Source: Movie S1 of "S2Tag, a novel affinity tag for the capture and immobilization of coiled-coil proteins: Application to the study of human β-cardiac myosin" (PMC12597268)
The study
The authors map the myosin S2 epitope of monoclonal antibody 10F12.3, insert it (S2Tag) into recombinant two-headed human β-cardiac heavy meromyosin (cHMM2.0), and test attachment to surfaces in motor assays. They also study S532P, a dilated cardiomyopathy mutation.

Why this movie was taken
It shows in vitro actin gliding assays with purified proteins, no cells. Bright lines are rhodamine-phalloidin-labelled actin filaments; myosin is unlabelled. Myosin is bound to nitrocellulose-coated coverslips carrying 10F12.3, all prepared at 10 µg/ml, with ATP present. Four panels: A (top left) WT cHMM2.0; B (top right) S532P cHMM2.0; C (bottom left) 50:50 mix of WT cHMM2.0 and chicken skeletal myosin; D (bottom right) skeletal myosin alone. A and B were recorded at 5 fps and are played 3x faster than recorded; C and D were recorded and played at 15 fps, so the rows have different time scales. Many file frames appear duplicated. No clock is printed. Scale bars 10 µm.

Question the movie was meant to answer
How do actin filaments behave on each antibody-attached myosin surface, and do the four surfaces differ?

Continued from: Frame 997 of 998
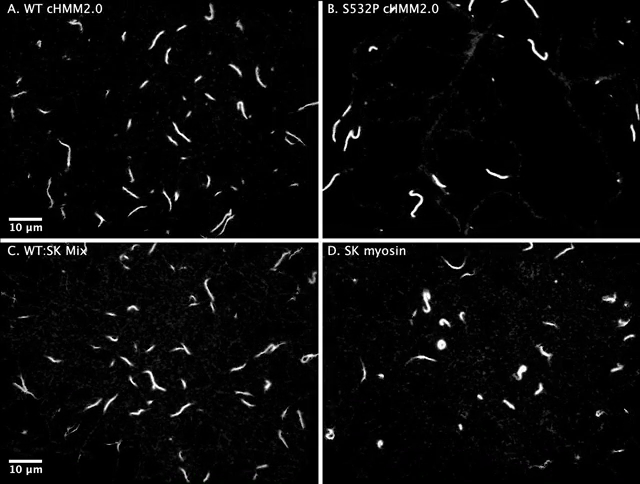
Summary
Antibody 10F12.3 anchors two-headed myosin by its S2 tail, leaving the heads free to cycle through ATP and push actin along. Each filament's polarity sets its direction, and its leading tip usually sets the route. No clock is printed, so times are frame numbers; each image fills two file frames, and the WT and S532P panels run three times faster than recorded.

By frame 67 all four lawns moved actin. Skeletal heads carried filaments around broad turns (frames 119, 363 and 863), while rear heads pushing against slowed fronts buckled or coiled others. Many jams later released: the skeletal coil at 727 to 789, WT rings at 363 and 863. Filaments crossed in opposite directions over the same heads (skeletal, 163 to 205; S532P, 1 to 163), showing that each follows its own polarity. S532P heads fed filaments slowly through fixed bends (309 to 727). On the mix, rings opened and overlaps dispersed. One long straight filament, held by a hooked rear from about 413 to 740, then came free and glided out of the field. Motion continued to the end.

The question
Antibody-held myosin moves actin on every surface, and the four differ. Tracking mobile filaments and correcting for playback gives median speeds of about 0.55 µm/s on S532P, 1.5 on WT, 2.3 on the mix and 4.9 on skeletal myosin. The movie's own legend lists 0.62, 1.68, 3.0 and 6.3 µm/s, the same order. S532P therefore moves actin nearly three times slower than WT. The mix falls below the average of its two parents, closer to WT.

That is consistent with cardiac heads braking skeletal ones, but the surface ratio of the two myosins is not shown. These values come from one field each, and simple tracking favours short, isolated filaments. Filament number and length differ, and equal 10 µg/ml preparation does not prove equal active head density. Stalled filaments lower averages, but they do not explain the S532P difference, because its mobile filaments are themselves slow.

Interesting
First, a few short filaments on skeletal myosin stay in one place from frame 1 to 997, while many larger jams clear. Nine spots there hold actin in over 90% of frames, against one to three on each other surface. Small clusters of ATP-insensitive heads could hold them; removing or blocking such heads raises the motile fraction in skeletal assays [PMC6494787]. Actin stuck to bare surface is also possible. I am confident of the stalling, but not of its cause. Block inactive heads with unlabelled actin, then count stalled filaments.

Second, most partings that look like breaks at sharp bends are overlapping filaments separating. In several cases (S532P, 119 and 163; WT, 205; skeletal, 257 and 565) the pieces were already separate filaments before they met. Myosin forces do fragment actin in other gliding assays [PMC7948409], but no parting here clearly shows it. Use sparse filaments in two colours, track total length, and vary motor density.

Third, S532P filaments pass slowly through fixed corners (309 to 727), so several heads probably keep hold. The defect may then be slower cycling or detachment, or a smaller stroke, rather than lost contact. My confidence is moderate. Measure speed against filament length and head density, plus ADP release and step size in an optical trap.

